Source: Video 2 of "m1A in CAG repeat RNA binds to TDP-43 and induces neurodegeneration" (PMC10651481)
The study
The authors ask whether adenosines in CAG repeat RNA carry the methyl mark m1A, and whether this mark affects TDP-43, a protein that can separate from solution into condensates. They work with cultured cells, animals and purified components.

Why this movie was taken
It belongs to a set of four comparing droplets of purified protein without RNA or with synthetic (CAG)7 RNA containing 0, 1 or 3 m1A. From the order of the files this one is probably the unmodified RNA (0 m1A), but no label confirms it. There are no cells. Green is recombinant TDP-43 tagged with eGFP (50 µM in this experiment), so bright round spots are protein droplets and the dark area is surrounding solution. The droplet assay uses a buffer with 10% dextran as crowding agent; droplets on a coverslip are viewed by confocal microscopy with a 100× oil objective. Single panel; no clock or scale bar is visible in the frames supplied, and the frame interval is not stated.

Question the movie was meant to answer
How do the TDP-43 droplets behave over time, including when they come close to one another, under this RNA condition?

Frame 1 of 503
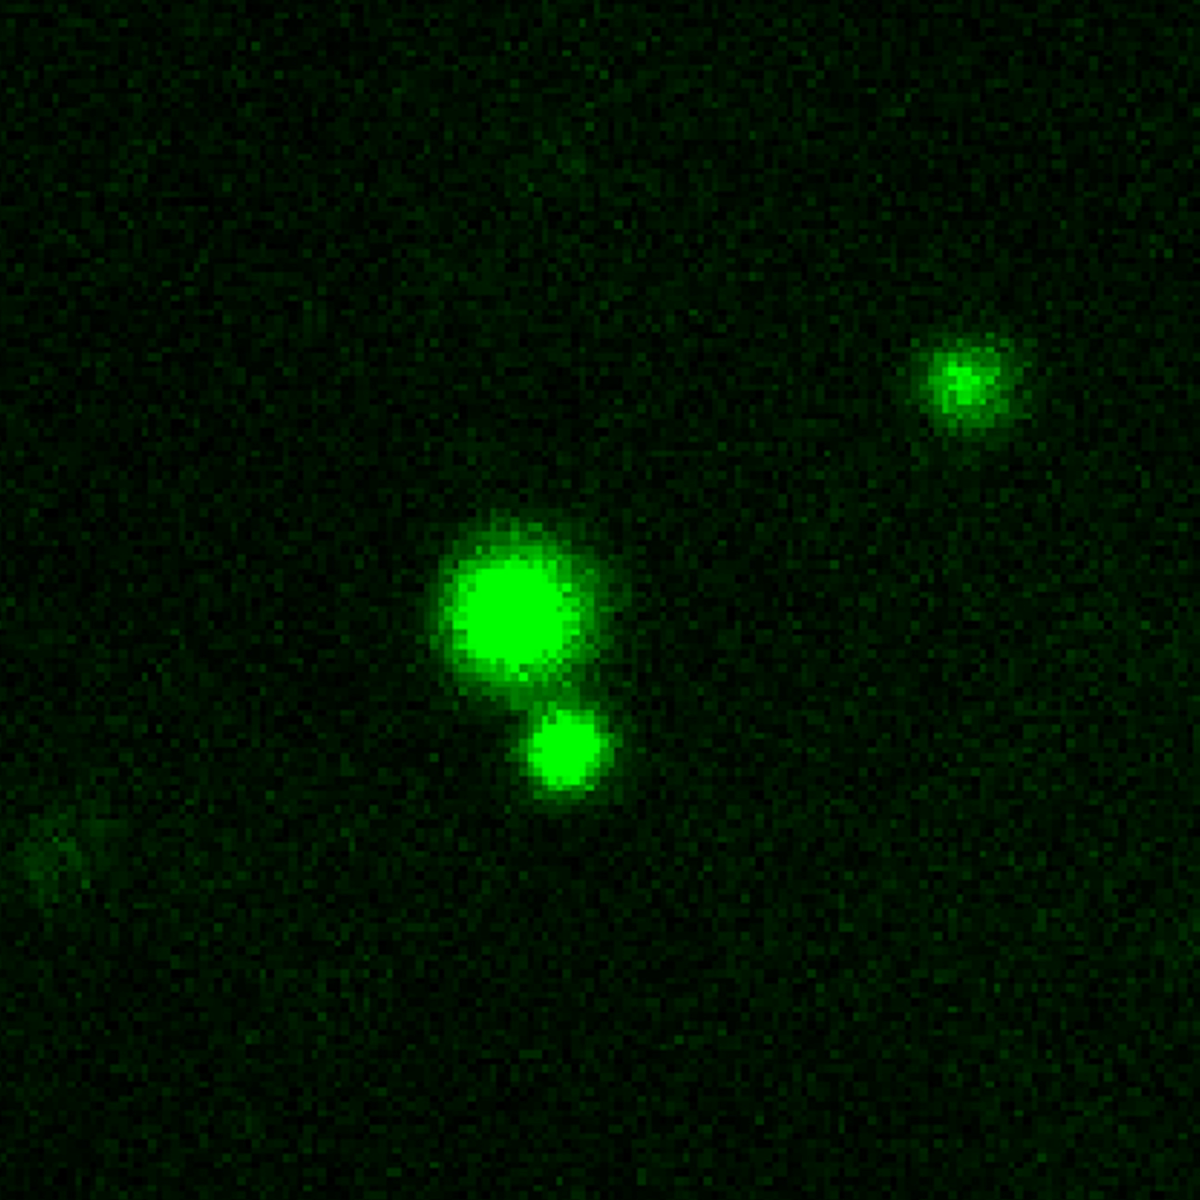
Purified TDP-43 has separated here into a protein-rich phase, seen as round eGFP-bright droplets, and a dilute phase, the dim solution around them. From other work, TDP-43 condenses mainly through weak contacts between its disordered, low-complexity C-terminal tails, helped by self-association of its N-terminal domain. Its two RNA-recognition motifs bind RNA, which can promote or dissolve condensates depending on sequence and dose. Dextran crowds the protein and favours demixing. The (CAG)7 RNA carries no label, so its location cannot be seen, and its unmodified state is only inferred from file order.

The experiment probes the material state of these droplets. Liquid droplets that touch should join and be rounded by surface tension, while gel-like ones should stick and keep their outlines.

At the start, a large droplet lies beside a smaller one. Both are nearly circular, as expected if surface tension shaped them, though a set droplet can keep a round form. Faint signal fills the gap between them, but blur from two bright neighbours could produce it, so contact is not established and no broad neck has formed. A dimmer droplet farther away, and a very faint one, probably lie partly outside the focal plane. The bright cores look saturated, so they cannot report protein concentration.

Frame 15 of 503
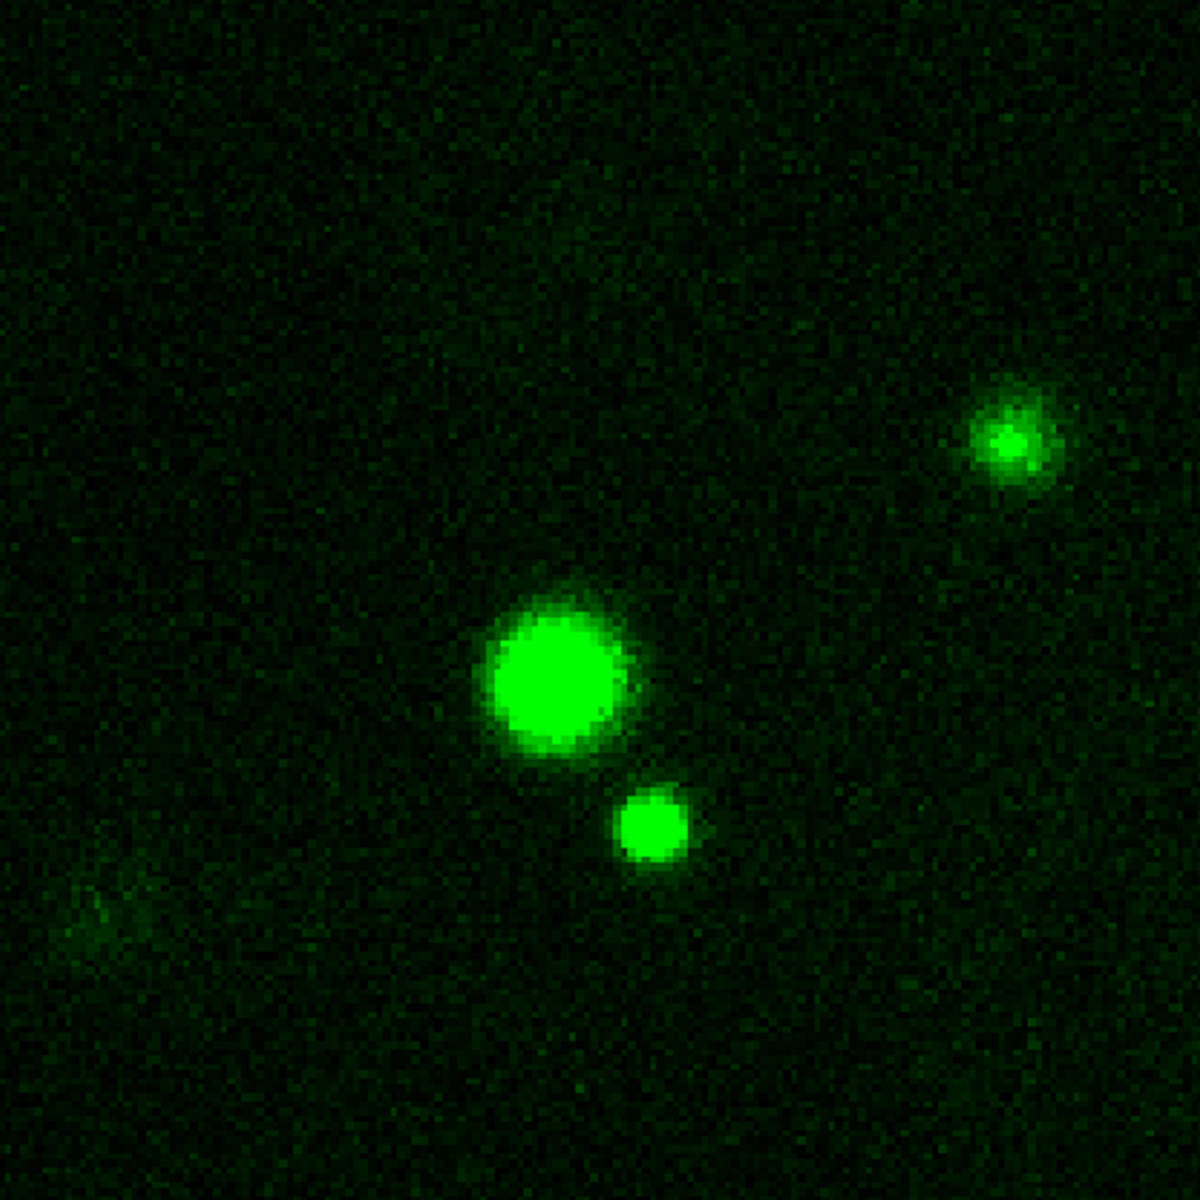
The two neighbouring TDP-43 droplets have moved apart without joining, so each is still a separate body of condensed protein. Dark solution now separates them, with no strand or stretched neck, which favours blur over a protein bridge as the source of the earlier faint signal. A brief touch between the sampled frames cannot be excluded.

All four droplets shifted by a similar amount in the same direction, as bulk flow or stage drift would cause. On top of this, the small droplet moved away from its large neighbour, while the other three largely kept their spacing. This is probably Brownian motion, since drag from the dextran-crowded buffer slows a small sphere less than a large one; uneven flow at different heights is another possibility. Its independent movement shows it is not firmly stuck to the neighbour.

The large droplet's wider, sharper core probably reflects a better focal position rather than protein uptake. Without clear contact, the lack of fusion does not yet distinguish liquid from gel.

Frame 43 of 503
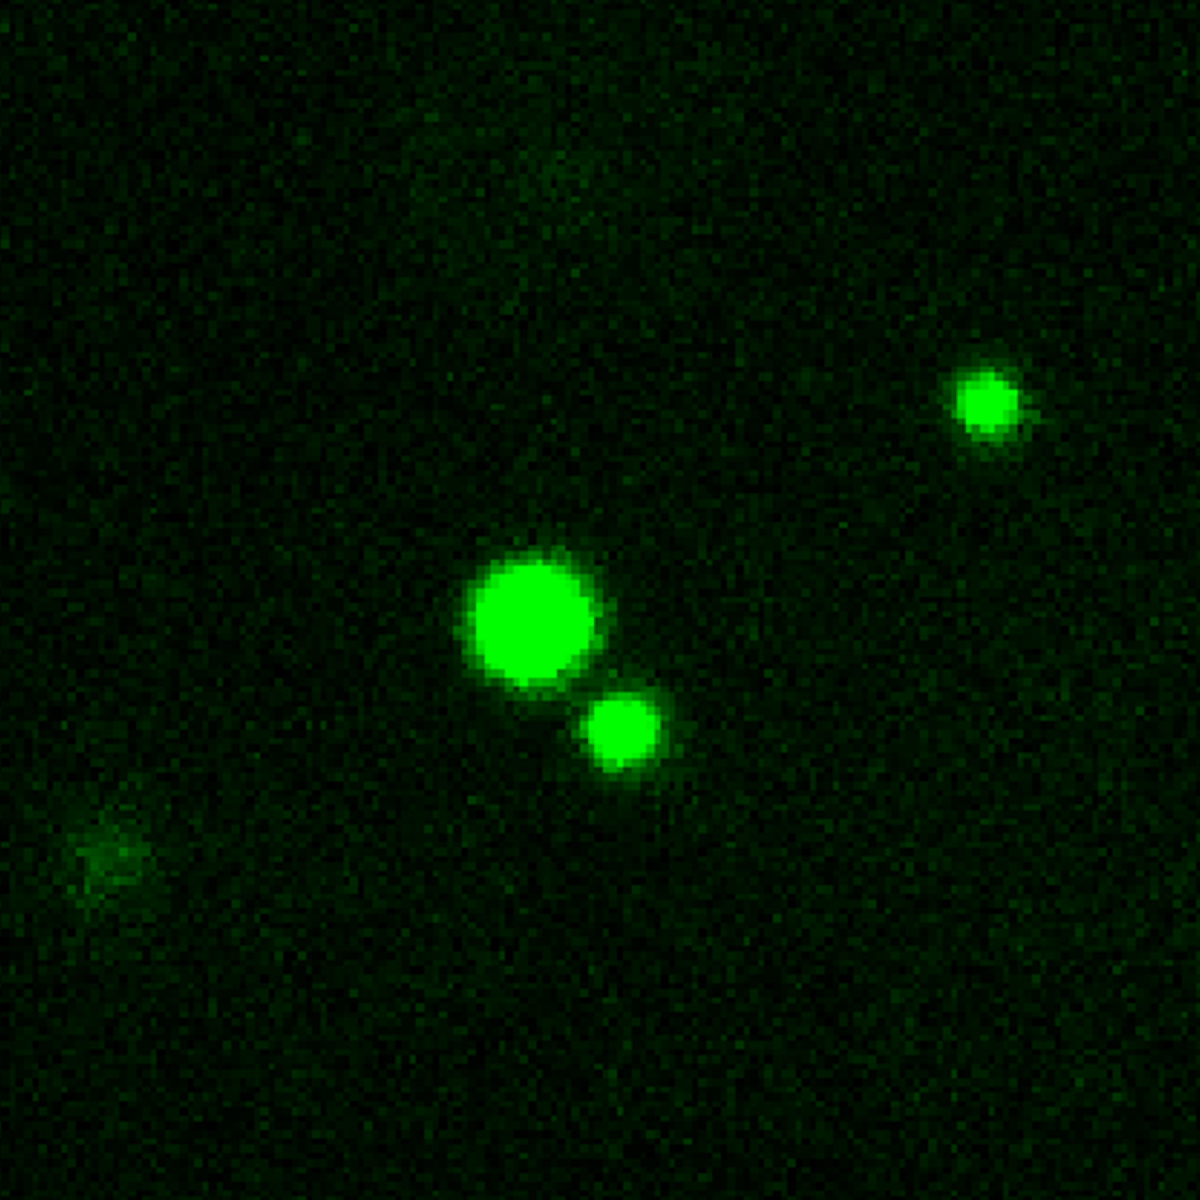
The two neighbouring TDP-43 droplets have come close again but still have not merged, so their earlier separation was reversible. The small droplet covered most of the approach early in the interval, and the pair then travelled together at nearly constant spacing. That back-and-forth supports Brownian wandering on top of shared drift, rather than steady flow pulling them apart.

Both droplets keep round outlines, and a narrow, dimmer gap remains between their cores, without a neck or flattened face. A thin film of dextran-thickened buffer probably still separates their surfaces; squeezing it out would slow the final approach. Weak adhesion is also possible, and a single optical plane cannot show contact above or below it. Liquid or gel therefore remains undecided.

The more distant droplet now has a bright, compact core, most likely because it entered the focal plane rather than recruited protein. The large droplet's apparent width fell and partly recovered, again fitting focus changes rather than dissolution.

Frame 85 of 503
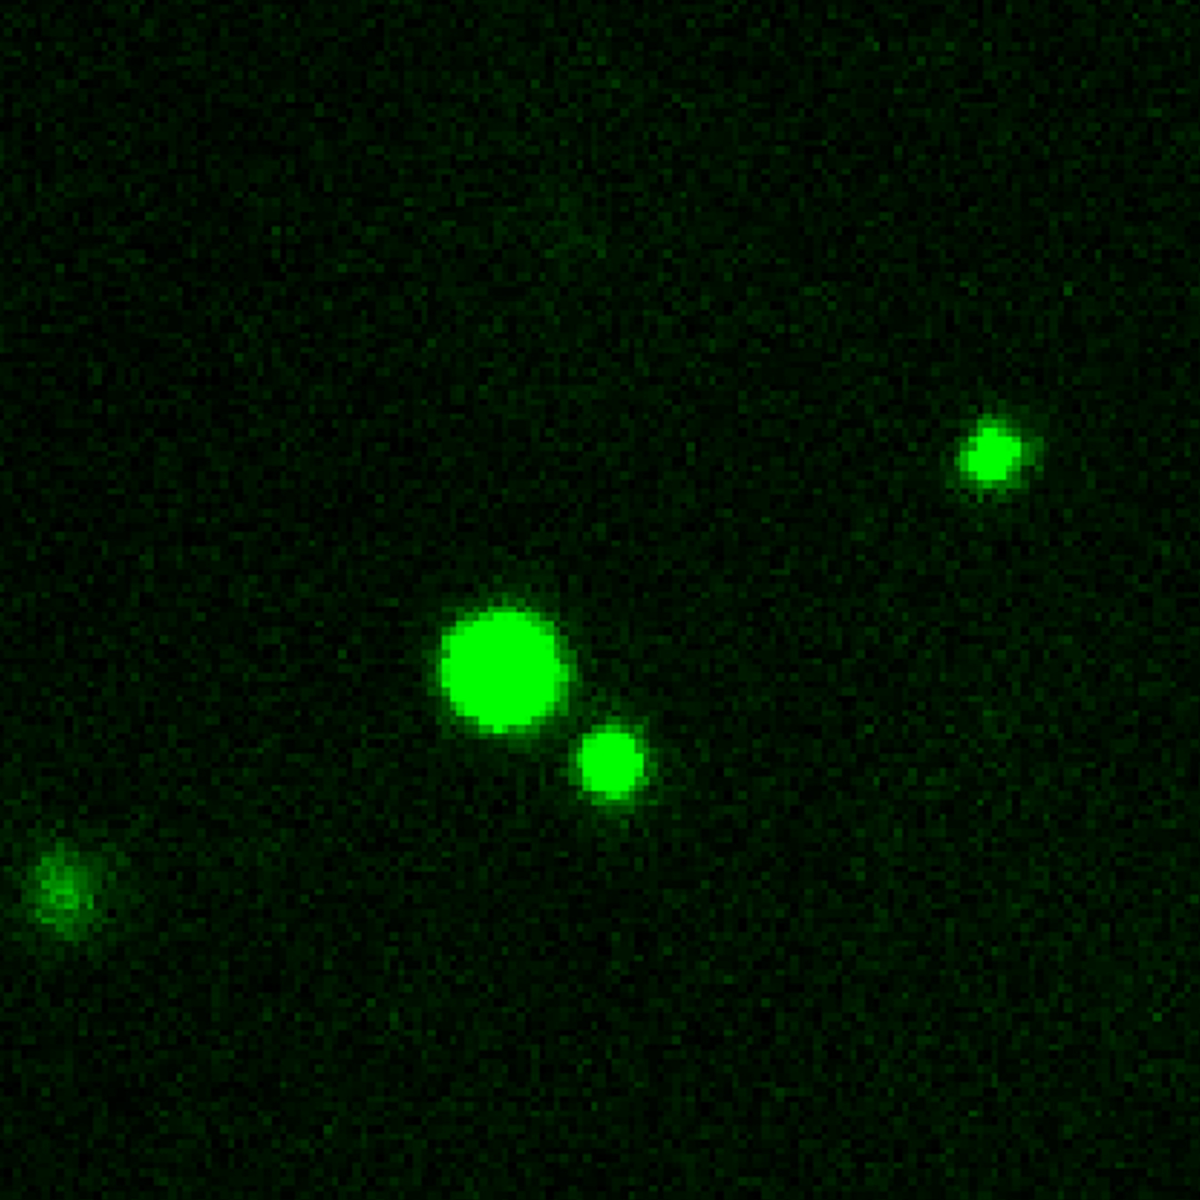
The two TDP-43 droplets remain close but separate, and the small one has swung partway around its large neighbour. The line joining their centres turned by roughly ten degrees while their spacing stayed almost constant, apart from a slight dip and recovery. Thermal motion probably drives this turning on top of the drift that carries all the droplets.

The persistent spacing makes weak association more plausible than before, perhaps through dextran-induced depletion attraction or sparse protein contacts across a thin buffer film. Chance proximity or slow diffusion in a viscous buffer could look the same. A rigid joint is not required, and the dim gap never fills or thickens into a neck. A small height offset could also keep the surfaces apart.

The droplets briefly looked slightly stretched along one shared direction, which fits motion during scanning better than fusion strain; they are round again now. Without proven contact, their failure to merge still cannot be taken as evidence of a gel.

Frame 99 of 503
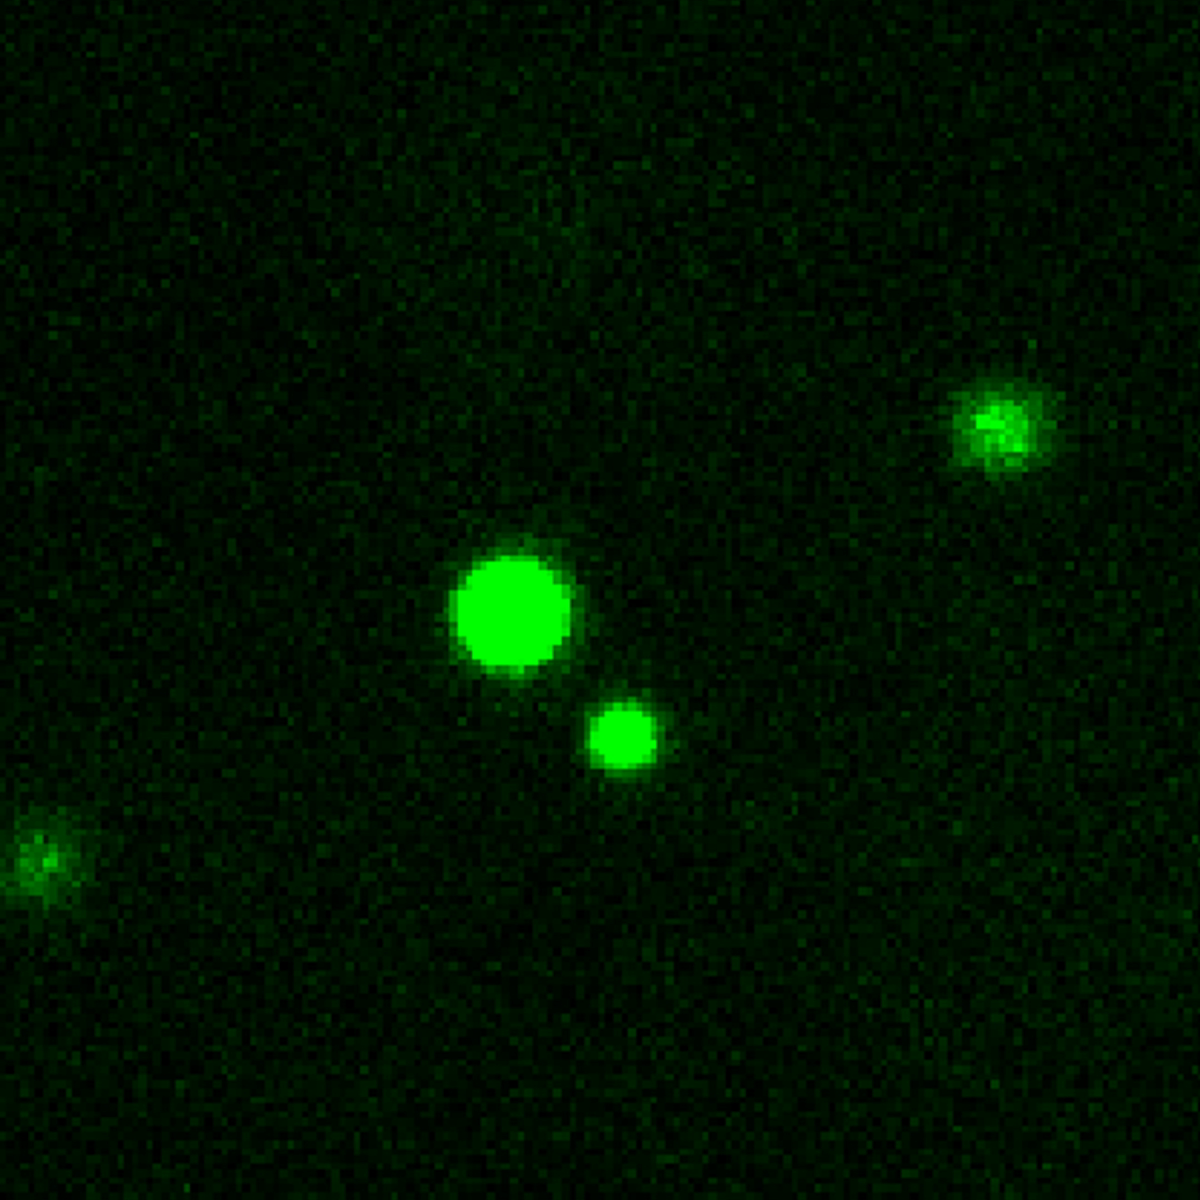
The two TDP-43 droplets have drifted apart again without fusing, which weakens the lasting association suggested in the last note. Their centre-to-centre distance grew by roughly a sixth, and dark solution separates them with no strand or drawn-out tip. Any attraction between them, from depletion or sparse protein contacts, was therefore weak enough to give way, or they were only near each other by chance.

This time the large droplet did most of the separating: the small one shifted about as far as the two distant droplets, while the large one travelled roughly twice as far in a similar direction. Brownian motion can still produce that in a single interval, but it should favour the smaller sphere, so uneven flow at different heights gains some weight.

The distant droplet that had sharpened is now dim and broad, most likely because it left the focal plane rather than dissolved. Both near droplets stay round, and without proven contact, their liquid or gel state remains untested.

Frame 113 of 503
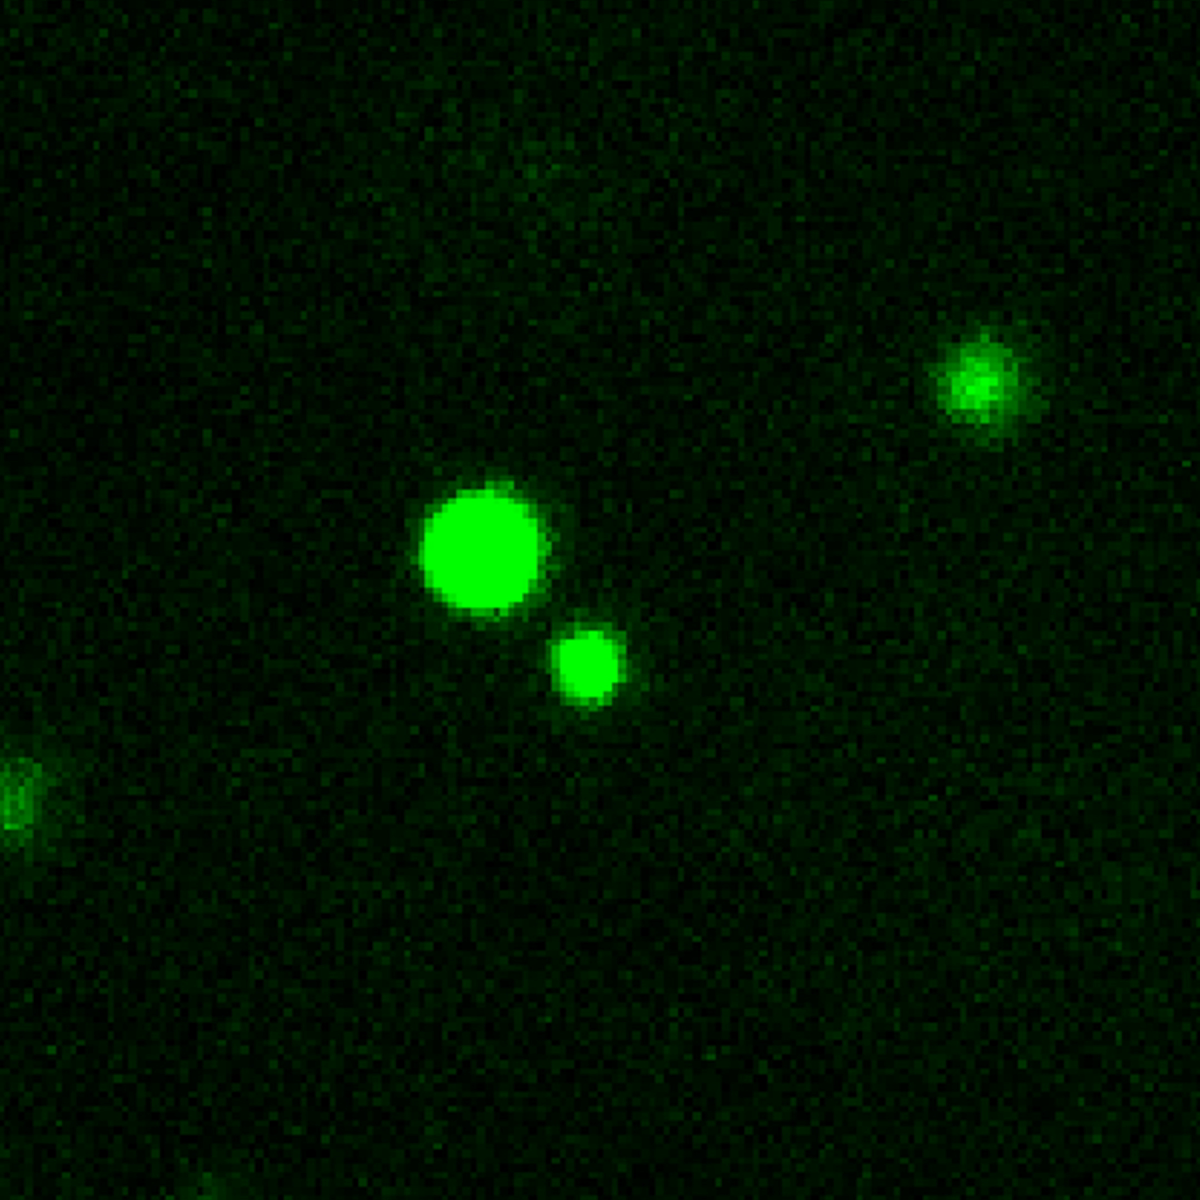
The two TDP-43 droplets have closed part of the gap that opened in the last interval, again without joining. Their centre-to-centre distance fell by a little under a tenth, roughly half of the recent separation, and the line between them barely turned. The small droplet made up the distance, travelling slightly farther than its large neighbour along the drift they share.

This reversal argues against steady flow pulling the pair apart and fits Brownian wandering, although uneven flow still contributes plausibly: the dim distant droplet, probably at another height, lagged behind the pair. A weak attraction is not needed to explain so small an approach.

Dark solution still lies between the two, and neither droplet bulges or flattens toward the other, so surface tension has had no visible joint to act on. The large droplet's slightly wider core probably reflects focus rather than growth. Liquid or gel remains untested.

